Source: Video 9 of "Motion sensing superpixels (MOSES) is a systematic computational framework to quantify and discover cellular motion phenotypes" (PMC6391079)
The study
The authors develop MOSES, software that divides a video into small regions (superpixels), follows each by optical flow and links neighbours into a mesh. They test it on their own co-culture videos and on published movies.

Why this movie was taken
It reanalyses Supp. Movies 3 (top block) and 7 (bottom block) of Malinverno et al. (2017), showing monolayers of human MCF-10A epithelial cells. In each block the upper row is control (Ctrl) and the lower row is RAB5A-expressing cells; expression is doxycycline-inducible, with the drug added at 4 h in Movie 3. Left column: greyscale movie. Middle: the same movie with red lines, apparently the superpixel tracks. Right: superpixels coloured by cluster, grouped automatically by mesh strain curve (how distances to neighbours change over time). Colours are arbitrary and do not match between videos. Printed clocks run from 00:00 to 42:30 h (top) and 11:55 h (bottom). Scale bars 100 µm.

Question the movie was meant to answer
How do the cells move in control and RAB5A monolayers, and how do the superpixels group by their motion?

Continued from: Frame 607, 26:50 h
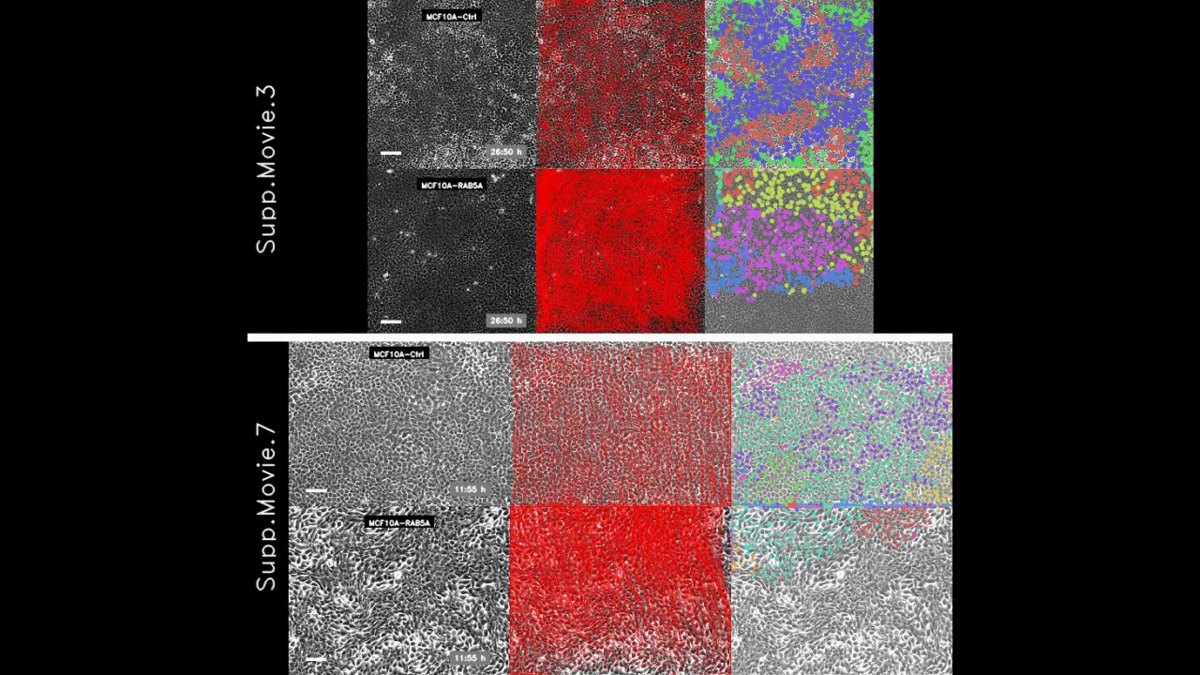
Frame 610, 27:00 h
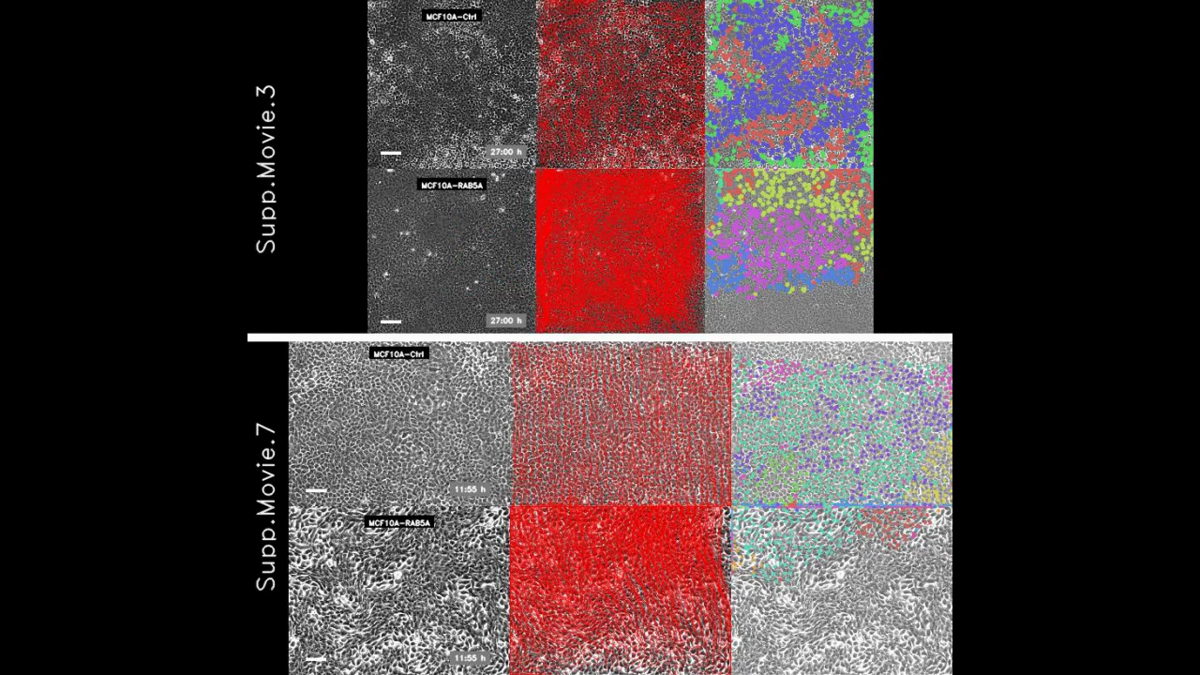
The linked cells of the upper RAB5A monolayer keep streaming, advancing about 4 µm in these 10 minutes along the same slanted course. That is what roughly 25 µm/h predicts, though by eye the bright, rounded cells seem simply to keep their arrangement. Nearly all regions move by similar amounts, so neighbours share one heading. The domains stay contiguous and the confluent strip of untracked cells behind them is essentially unchanged. The control field shifts rigidly by about 2 µm in the opposite sense, so a shared stage step cannot account for the RAB5A advance.

The RAB5A sheet again turns paler and its borders lose contrast in a single step, as it did at 25:20 before recovering around 26:00. Such repeated, reversible, sheet-wide switching, absent from the control, strengthens the case for focus or illumination at that position; junctions or cell height would hardly remodel everywhere so fast.

Upper control cells keep their bright-bordered patches. The lower recordings remain held at 11:55 h.

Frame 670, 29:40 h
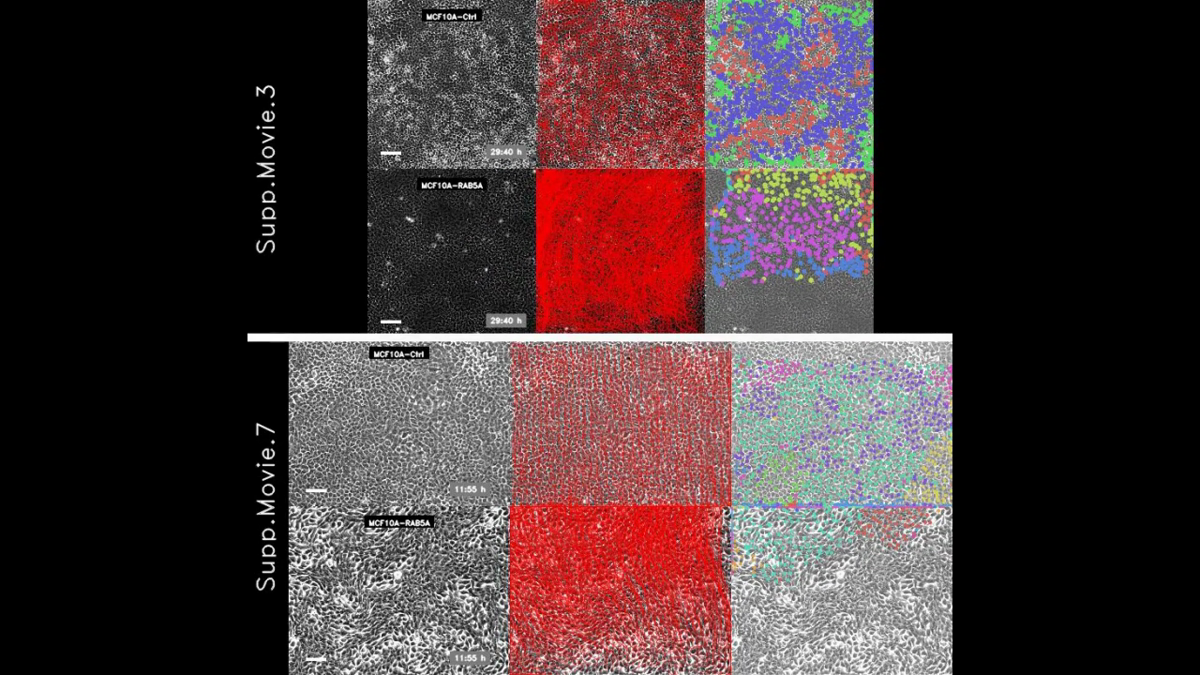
The upper RAB5A monolayer is still streaming as a linked sheet, on a slanted course that combines its earlier advance with a clear sideways component. Several bright, rounded cells at different places travel the same way, about 65–70 µm in 2 h 40 min, a steady 25–26 µm/h. Regions of the sheet now differ only modestly in speed and direction, so the shared heading has become unusually uniform. Such persistent, ballistic-looking travel resembles the flocking described for RAB5A sheets (PMC12442610). Superpixel domains remain contiguous and in order. The untracked strip behind them widens, and so does the one at the forward flank. RAB5A-sustained junction turnover probably keeps neighbours yielding. Control cells, which show no matching net movement, make a shared stage drift unlikely.

The RAB5A sheet darkens over roughly 50 minutes, from about 28:20, without a matching change in its flow, again pointing to illumination or focus.

Upper control domains hold their places. Bright-bordered control cells become more widespread over several frames, so progressive crowding or a height change is plausible, though slow focus drift is not excluded. The lower recordings remain held.

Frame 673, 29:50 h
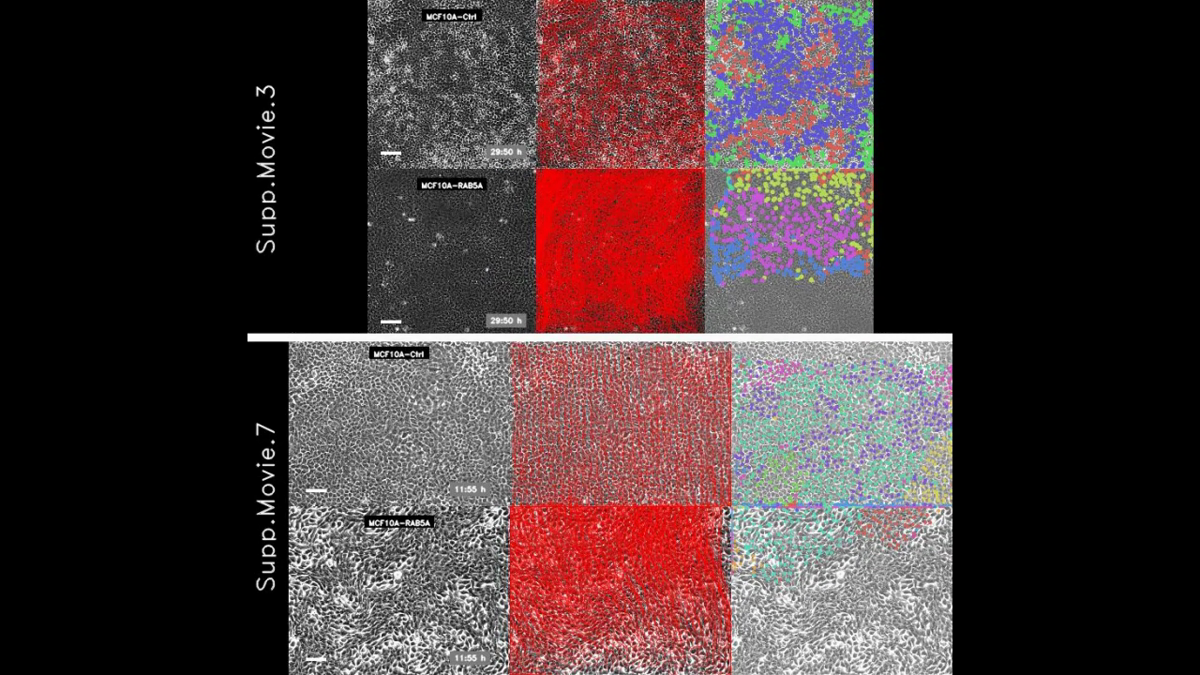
The upper RAB5A monolayer advances only about 3 µm in these 10 minutes, somewhat less than the 4–5 µm its recent pace would predict but along the same slanted course. Slow streaming therefore continues. Several bright, rounded cells keep their arrangement, while the domains and untracked strips look unchanged.

One bright, elongated object near the sheet's flank turns from a slanted to a nearly horizontal orientation while staying in place, and on the opposite side a single bright, rounded cell now appears as a close pair. Either may be a dividing cell whose spindle or daughters are rotating or separating, which can happen within minutes in other epithelia, but a dying cell or debris is equally possible at this resolution.

The RAB5A sheet turns uniformly paler in one step, reversing its earlier darkening without a matching change in the control, again favouring illumination or focus over junction remodelling. Upper control cells keep their places and bright-bordered patches; the lower recordings remain held.

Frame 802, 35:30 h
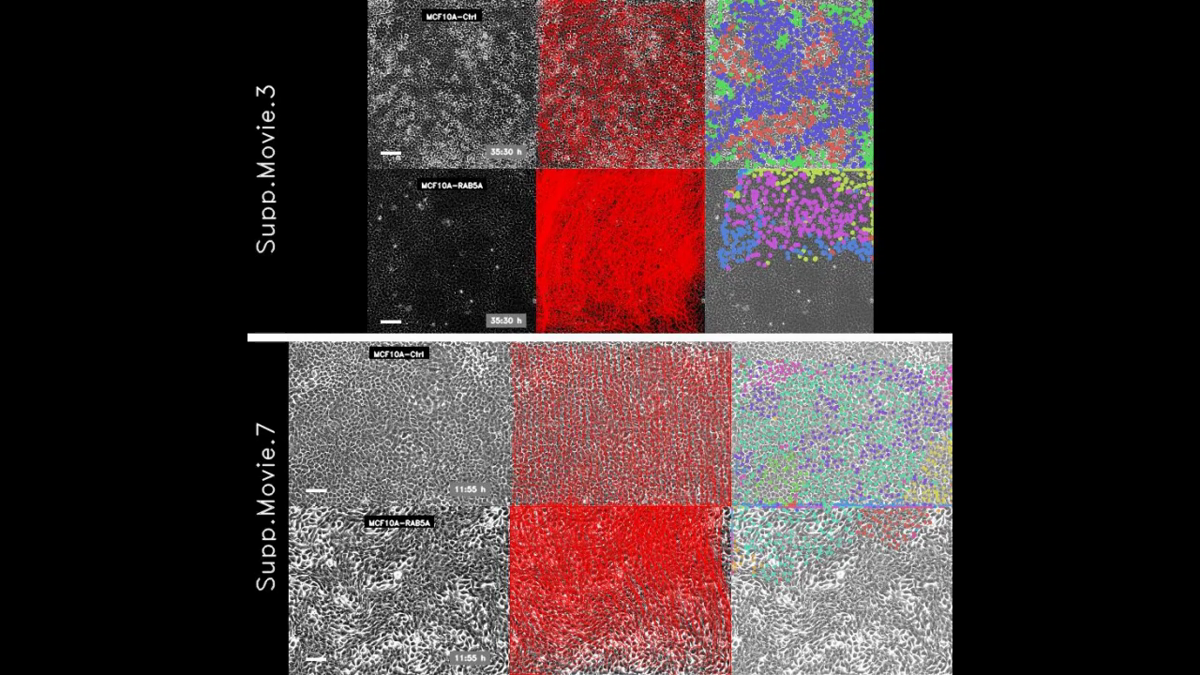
The upper-block RAB5A monolayer keeps its slanted course for about three more hours, then brakes. Cells travel roughly 65–70 µm by 32:40, with superpixel domains mostly still in order and the leading domain partly lost at the field border, but the pace already eases from about 25 to 20 µm/h. From then to 35:30 the cells gain only about 35 µm, slowing steadily to a near standstill in the last hour. Rising density or loss of shared orientation could brake the linked cells, or they may be pausing before another turn, as they did around 16 h; waning RAB5A cannot be judged here. The long, gently curved tracks record the changing direction.

The sheet's uniform darkening fits illumination or focus.

Upper control domains remain in place, but bright-bordered cells now cluster into more distinct patches, probably through local crowding or height differences without large-scale flow. The lower recordings remain held.

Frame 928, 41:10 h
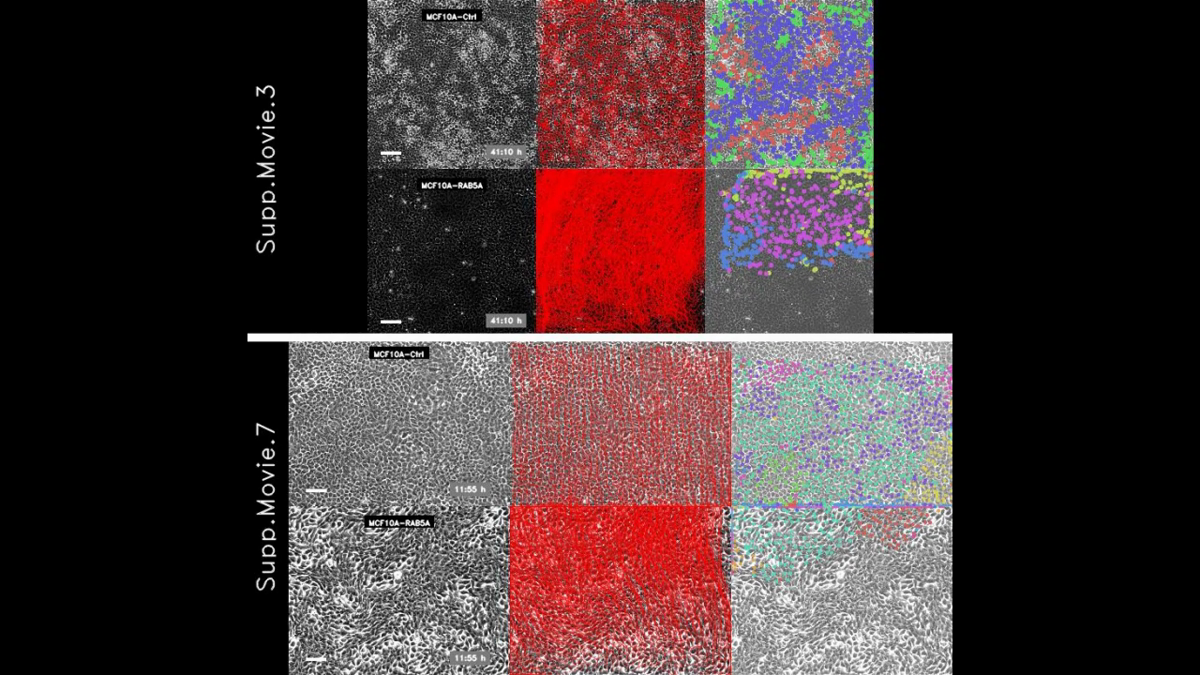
The upper-block RAB5A monolayer has lost its fast streaming and now creeps partly backward. Its cells slip back less than 10 µm in the two hours after 35:30, then by roughly 20 µm more by 41:10. The backward pace peaks near 7 µm/h between 37:30 and 39:30, several-fold slower than the earlier 25–30 µm/h flow, and then eases. The pause therefore looks like another, weak change of heading rather than a complete arrest. The linked cells can probably still yield but no longer share a strong direction, perhaps because density has risen or protrusions are less aligned; falling RAB5A cannot be excluded. The superpixels spread apart in places, but those caught at the field border may not return with the cells, so this is weak evidence of stretching. Control cells show no matching net shift, so shared stage drift is unlikely.

Upper control domains stay in place while bright-bordered cells consolidate into rounder patches. Small gaps between superpixels widen beside some of them, so local spreading may contribute and crowding alone is less certain. The lower recordings remain held.

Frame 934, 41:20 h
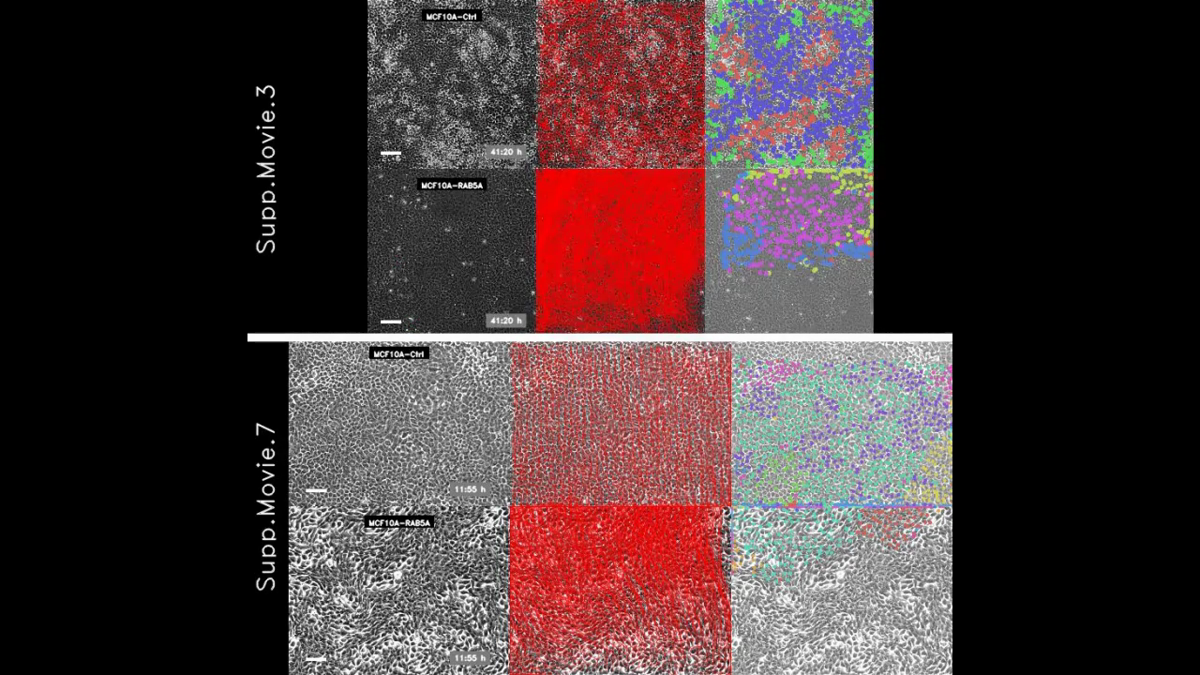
The linked cells of the upper RAB5A monolayer make no resolvable movement in these 10 minutes. Scattered bright, rounded cells keep both their places and their spacing, and the trailing superpixel domains hold their border. At the slow backward creep of the last few hours, cells would travel only about 1–2 µm, below what can be resolved here, so this neither confirms continued creep nor shows that the sheet has re-jammed.

The RAB5A sheet turns uniformly paler in a single step while the control does not match it, again favouring illumination or focus over junction remodelling. The track overlay looks more filled in at the same moment, although the rounded cells stay put, so its density alone is an unreliable measure of how far these cells have moved.

Upper control cells keep their bright-bordered patches, with no sign of collective flow. The lower recordings remain held at 11:55 h.

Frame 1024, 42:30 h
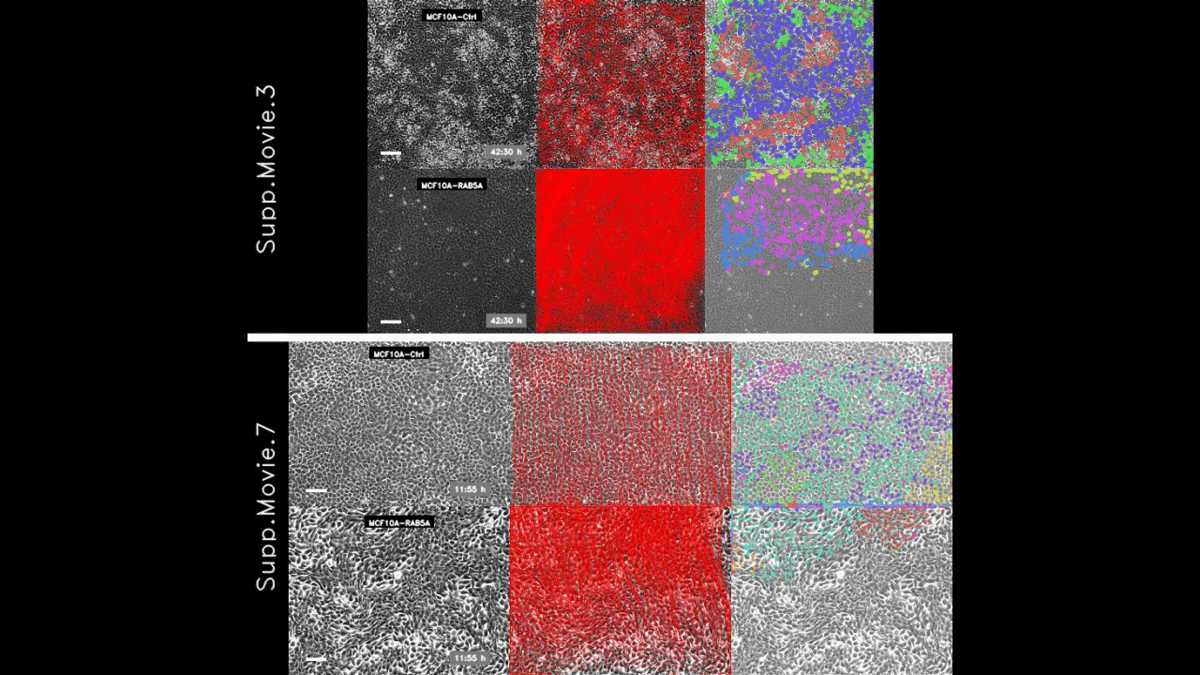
The upper RAB5A monolayer ends its recording quiet but confluent. Over these 70 minutes several bright, rounded cells hold their positions and the trailing superpixel border barely moves, while a few other rounded cells change in brightness, possibly through division or extrusion. At the earlier 25–30 µm/h, cells would have moved about 30 µm; they drift only about 2–4 µm, so fast streaming has not resumed. The recent backward creep would amount to only about 5 µm, near the limit of detection, so full jamming is not shown. Rising density or lost alignment remains a guess.

Control cells also stay in place. Some bright-bordered patches overlap one cluster in the strain map, but that cluster is only slightly brighter than the rest of the sheet, and superpixels were shifted onto different cells at 16:20. The overlap is therefore too weak to show a shared history of deformation.

Overall, RAB5A gave long-range flow that changed speed and direction. The recording stops at 42:30 h; like the lower block, its later stillness is a held image.

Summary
MCF-10A cells form a confluent sheet in which junctions tie each cell to its neighbours, so a cell moves only if they yield or travel with it. In other work, RAB5A speeds E-cadherin turnover without changing its total level (PMC12442610) and drives lamellipodia through internalised EGFR, ERK and WAVE2 (PMC10156599), which fluidises jammed sheets; this movie shows only the resulting motion.

In the upper block, doxycycline comes at 4 h. RAB5A cells begin shifting together roughly 2 h later, a delay that fits new protein being made. They drift at about 15 µm/h, fade to a few µm/h by 16 h, then turn and accelerate, passing 20 µm/h near 22 h and holding about 25 µm/h to about 31 h. After that they brake to a near standstill by 35:30, creep back about 25 µm and are nearly still by 42:30, while staying confluent. Control cells jostle but largely keep their places and develop bright-bordered patches. At 16:20 both upper fields jump about 150 µm in one step, so the view was repositioned.

In the lower block, RAB5A cells show no shared motion for an hour, align, accelerate to nearly 80 µm/h by 5 h and hold about 70–75 µm/h until that recording ends at 11:55 h. Its controls shift mainly in two uniform episodes, near 1 h and 8 h, probably stage displacement.

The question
The movie answers this partly. The difference in motion is clear: control cells largely keep their places, whereas RAB5A cells travel many cell lengths as contiguous sheets (10:30, 25:20 and 29:50 upper; 05:15 and 11:55 lower). Superpixels also group differently. Control maps have one dominant cluster with smaller patches; RAB5A maps have several broad neighbouring domains, suggesting regions with distinct deformation histories.

What the clusters mean physically is less clear. The strain curves are not shown. In the upper block the superpixels did not follow the 16:20 jump, so each then sat on different cells and its curve joins two histories. Superpixels trapped at field borders, stage steps and contrast jumps may also shape the clusters. One field per condition cannot show reproducibility, and no molecular mechanism is visible.

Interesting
First, upper-block RAB5A flow fades and turns around 16 h, and brakes again after about 31 h with a weak reversal. Cells may collectively lose and regain polarity, or density may brake them. Confidence is good for the second slowing, since controls show no matching movement, and moderate for the turn, since the view was repositioned as it happened. Nuclear tracking, density counts and RAB5A levels would separate these.

Second, bright-bordered patches spread in the upper control from about 23:30 to 29:30 and then persist, but not in its RAB5A partner. Static sheets may let local crowding or height differences persist, while flow keeps redistributing cells. Flow need not even out density: RAB5A-fluidised monolayers show larger density fluctuations in other work (PMC10156599). The patches are clear; their cause is uncertain, since focus could contribute. Confocal height maps, nuclear counts and blocking division would test it.

Third, lower-block RAB5A cells become elongated and locally aligned from about 8 h to 11:55, hours after the flow reached full speed, while controls stay polygonal. Their long axes lie mostly across the flow, so simple stretching along it is unlikely; compression along the flow could be involved. Confidence is moderate to low, because contrast also rises. Membrane-labelled segmentation could show how elongation relates to local strain, and blocking protrusions would test dependence on polarity.

